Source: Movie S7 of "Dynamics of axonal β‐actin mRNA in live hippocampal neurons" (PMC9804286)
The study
The authors film single endogenous β-actin mRNA particles in cultured hippocampal neurons from MCP × MBS mice, in which each β-actin mRNA can carry up to 48 GFP molecules, and ask how the mRNA moves in axons.

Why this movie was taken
It belongs to the dual-colour imaging of mRNA and actin in live neurons, with no drug treatment mentioned. Green is GFP-labelled β-actin mRNA; red is F-actin, labelled by mCherry-UtrCH in sparsely transfected neurons so that axons can be recognised by shape. Regions of dense F-actin along an axon are called actin patches. Single merged panel, HILO microscopy with two cameras, one image every 5 s; the printed clock runs from 00:00 to 16:40 (read as min:s). No scale bar is visible in the frames supplied.

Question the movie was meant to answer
How do β-actin mRNA particles behave along the axon over time, and how does their position relate to the F-actin signal?

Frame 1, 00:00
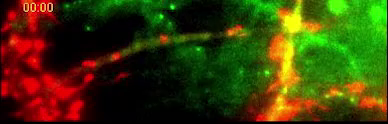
These are cultured hippocampal neurons in which every β-actin mRNA can carry up to 48 MCP-GFP molecules, so a single transcript can show as a small, bright spot above the haze of unbound MCP-GFP. Because all the neurons carry the GFP system but few are transfected with mCherry-UtrCH, which binds F-actin, many GFP spots here lie in neighbouring, unmarked cells. In other work, β-actin mRNA is packaged with RNA-binding proteins, moved along microtubules by motors, and held where local actin synthesis may be needed. Axons receive far less of it than dendrites, and the movie asks whether the particles there travel, wander or dock, and whether they do so at F-actin patches.

A thin process, probably the axon of interest, runs between a dense F-actin-rich mass and a thicker process. The thicker one bears F-actin-rich side protrusions and is probably a dendrite with spines. The thin process already holds several separate F-actin patches, joined by stretches with weak F-actin and diffuse GFP. The patch in the close-up has no distinct mRNA particle on it; GFP is slightly raised in the shaft to either side, too faintly to call a transcript. One frame cannot show which particles are mobile.

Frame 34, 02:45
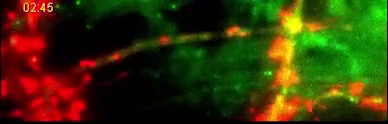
The axon's F-actin patches stay in place for nearly three minutes while their outlines change. All four keep their positions along the shaft, but the one nearest the presumed dendrite gathers into a rounder clump with a short tail, and the one nearest the dense mass spreads lengthwise. Filaments are probably assembling and disassembling within anchored patches, although focus softens over this interval and some rounding may be blur. In other work, axonal actin includes a dynamic population of filament trails thought to grow from fixed sites along the shaft (PMC4536388). In the dense mass, two neighbouring F-actin lobes merge into one block, as motile protrusions might, though saturation hides detail.

No distinct β-actin mRNA particle enters, crosses or docks on the axon, so the patches are not visibly holding transcripts. Particles elsewhere behave differently: beside the presumed dendrite, one already present at the start wanders a short way toward the dendrite by 00:45, drifts back and is lost after 01:10, while a neighbour closer to the dendrite persists with small shifts. Such confined wandering suits a tethered or slowly diffusing transcript. Both lie outside the marked axon, probably in unmarked neurites. Fading of some spots may partly be GFP bleaching or focus drift.

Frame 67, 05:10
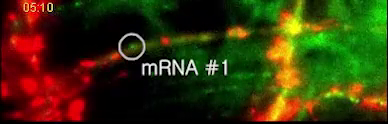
The axon now carries its first distinct β-actin mRNA particle, marked mRNA #1 by the authors, and it is already moving. At 05:00 the shaft is empty; at 05:05 a weak GFP signal lies over the second patch from the dense mass; at 05:10 the particle is in the shaft beyond that patch, between it and the small round patch. If both signals are the same mRNA, it came from the side of the dense mass and left the second patch within 5 s. Such quick progress along the shaft suits motor transport on microtubules better than drift into focus at one spot. In retinal axons, fast runs of β-actin mRNA are lost when microtubules are depolymerised but not when F-actin is disrupted (PMC6139529).

The four patches were already in place before it appeared and keep their positions, with only modest reshaping of the clump nearest the presumed dendrite. Their persistence without a visible particle suggests that they do not need an mRNA docked on them over minutes; existing actin protein probably maintains them. Whether mRNA #1 later stops at a patch or passes it is still open.

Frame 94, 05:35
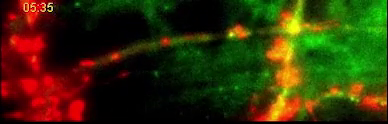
MRNA #1 runs along the axon toward the presumed dendrite and reaches the F-actin clump there within 25 s. Its path can be followed: still short of the small round patch at 05:15, beyond it at 05:20, near the end of the GFP-filled shaft at 05:25, and at the clump's shaft-facing edge at 05:35, with only the 05:30 position unclear. The moves all go one way and cover a long stretch in seconds, so this β-actin mRNA is probably carried by a motor on microtubules; free diffusion would rarely be so consistent.

The particle crosses the round patch between two images without a visible stop, so dense F-actin there need not block or capture an mRNA. At the clump it overlaps the margin, but this single moment cannot tell docking from passage. The four patches hold position. The clump's outline becomes more lobed, which could be actin turnover and is partly the added GFP signal; similar reshaping was seen before any particle came, so it cannot be credited to the mRNA.

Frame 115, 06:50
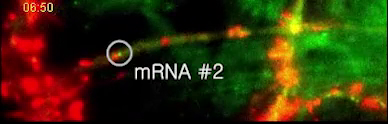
MRNA #1 passes the F-actin clump and crosses the presumed dendrite, and a second β-actin mRNA then enters the same axon. mRNA #1 is at the clump's far edge by 05:40, next to the dendrite by 05:55 and beyond it from 06:05, in line with the axon, until it is lost far along at 06:40. The axon therefore continues past the dendrite. The particle crosses the clump at about its usual pace, so this was passage rather than docking. It slows to less than half that pace along an F-actin-rich stretch just beyond the dendrite, then speeds up again. Dense actin there might hinder transport, although a switch between motors would look similar.

mRNA #2 appears at 06:35 beside the patch nearest the dense mass, shifts only slightly until 06:45, and by 06:50 sits at the far edge of the second patch. A short pause followed by a quick step across a patch suits a cargo gaining an active motor. It heads the same way as mRNA #1; whether that is away from the cell body cannot be told here. The four patches stay in place.

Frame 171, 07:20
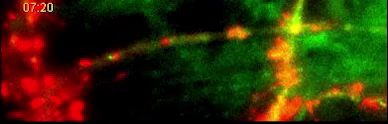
Two β-actin mRNA particles now travel the axon one behind the other. mRNA #2 leaves the second patch, reaches the shaft between that patch and the small round one by 06:55, lingers there to about 07:05, moves onto the round patch at 07:15 and lies at its far side at 07:20. mRNA #3 appears at 07:15 beside the patch nearest the dense mass and at 07:20 is at the near edge of the second patch, where the authors label it. Both are visible at once in different places, so #3 is a new arrival and not #2 stepping back.

Both enter from the side of the dense mass and head for the presumed dendrite, as mRNA #1 did, which suggests that this axon is carrying β-actin mRNA mainly one way during these minutes. mRNA #2 advances in steps with a pause in shaft poor in F-actin, so pausing does not require a patch; a brief detachment from microtubules or loose tethering could explain it.

Beyond the dendrite, a fixed site in line with the axon brightens in both GFP and F-actin from 06:55. This is more like an axonal swelling than an mRNA. The four patches hold position.

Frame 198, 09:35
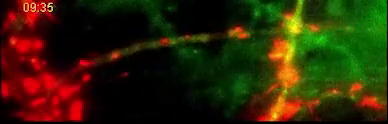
In the same axon at the same time, one β-actin mRNA runs while another lingers. mRNA #3 leaves the second patch by 07:25, catches up with mRNA #2 just past the small round patch at 07:35 and moves ahead by 07:40. It crosses the F-actin clump between 07:55 and 08:00, passes the presumed dendrite around 08:10, slows along the F-actin-rich stretch beyond it, and speeds up again until it is lost after 08:50. This repeats mRNA #1's course, including the slowing, so the clump does not capture every arrival and the stretch beyond the dendrite probably hinders passing mRNAs.

mRNA #2 stays just past the round patch from 07:25 to 08:55, edging forward and then back, and by 09:05 has retreated to the edge of that patch. A back-and-forth cargo may be loosely tethered or switching motor direction. The two could have exchanged identities when they met, but the runner's steady pace favours overtaking.

A small F-actin spot emerges at 08:55 where mRNA #2 had lingered. It precedes the sharper focus at 09:35, so it probably is new assembly. Local actin synthesis is tempting, but nothing here reports translation.

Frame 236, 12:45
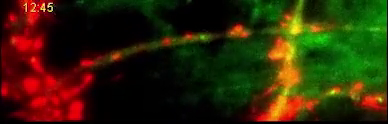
A small fifth F-actin accumulation strengthens in the axon, and the lingering β-actin mRNA creeps past it. A faint GFP particle, probably mRNA #2, stays near the small round patch: on its dendrite-facing side until 10:05, on its other side at 10:10 to 10:20, and back again by 10:30. It thus crosses dense F-actin in both directions, which suggests a short tether or motors pulling alternately. It is too dim to follow surely from 10:40 to 11:15. From 11:55 it moves on toward the presumed dendrite, draws level with the new F-actin spot at 12:00, rests just beyond it from 12:10 to 12:30, and at 12:45 is slightly farther along.

The F-actin spot smears along the shaft at 10:05, grows from about 11:00 and peaks between 12:00 and 12:25 at roughly three times its earlier contrast. Growth begins before the particle returns to it, so an arriving mRNA did not start it; supply of actin from the transcript nearby remains possible but untested.

On the spiny-looking side process beyond the dendrite, two GFP spots overlie or adjoin F-actin, one for about a minute and the other for about two. These may be docked mRNAs, though overlap with unmarked neurites is possible.

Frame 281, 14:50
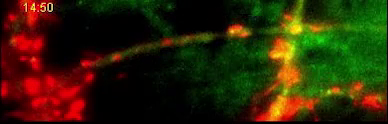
A β-actin mRNA, probably mRNA #2, creeps along the last of the shaft and reaches the F-actin clump nearest the presumed dendrite, which the authors mark as anchoring. It can be followed almost without a break: it advances slowly to the end of the GFP-filled shaft by 13:35, lies as a dimmer spot in the thin link to the clump from 13:40 to 14:35, touches the clump's shaft-facing edge at 14:40 and is just inside it at 14:50. Its average pace here is about a fifteenth of that of mRNA #1 and #3. Such slow one-way progress could come from brief motor pulls between long tethered periods, from a slow actin-based motor, or from being carried with moving material; confined diffusion alone would not favour one direction.

The runs went straight across this clump, so the slow particle may be more readily caught, perhaps because it is no longer driven by an active motor. The clock stops at 14:50 behind the label, so the contact so far spans only about 10 s, too short to show anchoring.

The small F-actin spot fades between 13:20 and 14:00, after the mRNA has moved on, while the neighbouring round patch persists. It has probably disassembled.

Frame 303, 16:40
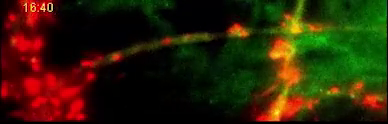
The F-actin clump nearest the presumed dendrite now holds a β-actin mRNA long enough to support the authors' anchoring label. A compact GFP-rich spot, probably mRNA #2, is on it from 14:40 to about 16:10, a minute and a half, whereas mRNA #1 and #3 each crossed the same clump within about 10 s. The spot moves inward by 15:05, keeps almost the same place for nearly a minute, then shifts toward the clump's middle from 16:00 while staying inside its outline. A transcript loosely tethered to actin by myosin or RNA-binding proteins might behave this way. From 16:15 the spot is hard to separate from the clump's own signal, so release, bleaching or focus drift could have ended it. In retinal axons, RNA granules that dock for more than 10 s often precede a new protrusion (PMC5563073); none is seen here.

The clump changes its lobes without lasting enlargement, so the stay brings no visible sign of new actin. A weak F-actin signal returns by 16:40 at the former site of the small spot, with no particle beside it. That site may therefore assemble actin repeatedly without a docked mRNA.

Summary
Β-actin mRNA visits this axon as a few single particles while F-actin patches persist along the shaft. Four patches keep their positions from 00:00 to 16:40 as their shapes change. No distinct mRNA is on the axon before 05:05, so the patches do not visibly need a docked transcript. All three labelled mRNAs enter from the side of the dense F-actin mass and head for the presumed dendrite. mRNA #1 runs from the second patch across the clump (05:35 to 05:40) and past the dendrite until 06:40. mRNA #3 repeats this course from 07:15 to 08:50, overtaking mRNA #2. mRNA #2 enters at 06:35, lingers past the small round patch from 07:25 to 08:55, shuttles back around that patch, then creeps forward from 11:55 and reaches the clump at 14:40, where it stays until about 16:10. A small F-actin spot appears by 08:55, peaks near 12:00 to 12:25 and fades by 14:00. Motor transport, loose tethering and selective capture by dense actin would together explain this behaviour.

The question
The movie answers this largely for three particles. β-actin mRNAs either run (#1 and #3 covered the stretch from second patch to clump in about 35 s) or pause, reverse and creep (#2 took nearly 8 min over it). Their relation to F-actin depends on the particle: the runners cross the clump at full pace, while the slow one is held there for a minute and a half, the best evidence for anchoring. Pausing also occurs in actin-poor shaft and beside the round patch, so dense actin is neither required for pausing nor sufficient for capture. Tracks are nearly continuous, but #2 and #3 could have exchanged identities when they met at 07:35, #2 is dim from 09:10 to 11:50, bleaching or focus drift could end a signal, and overlap does not prove binding. Three particles in one axon cannot show a preference for patches over chance.

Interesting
Runners passed the clump and the slow particle stopped, which could mean that anchoring depends on the mRNA's motor state more than on the patch. Confidence is high for the difference, low for the cause. Track many particles, score capture against speed on arrival, and disrupt F-actin or myosin.

Both runners slowed to less than half their pace on the F-actin-rich stretch just beyond the dendrite and then sped up. This could mean that actin there hinders transport, or that the path changes at the crossing. Confidence is moderate, with two particles. Repeat after F-actin disruption.

An F-actin spot arose where mRNA #2 had lingered, grew before the mRNA came back, faded after it left, and weakly returned without it. This could reflect local translation or a recurrent assembly site; axonal actin patches co-localise with presynaptic proteins in other work (PMC4536388). Confidence is high that it formed, low that the mRNA caused it. Image nascent actin and a presynaptic marker, with and without a translation inhibitor.

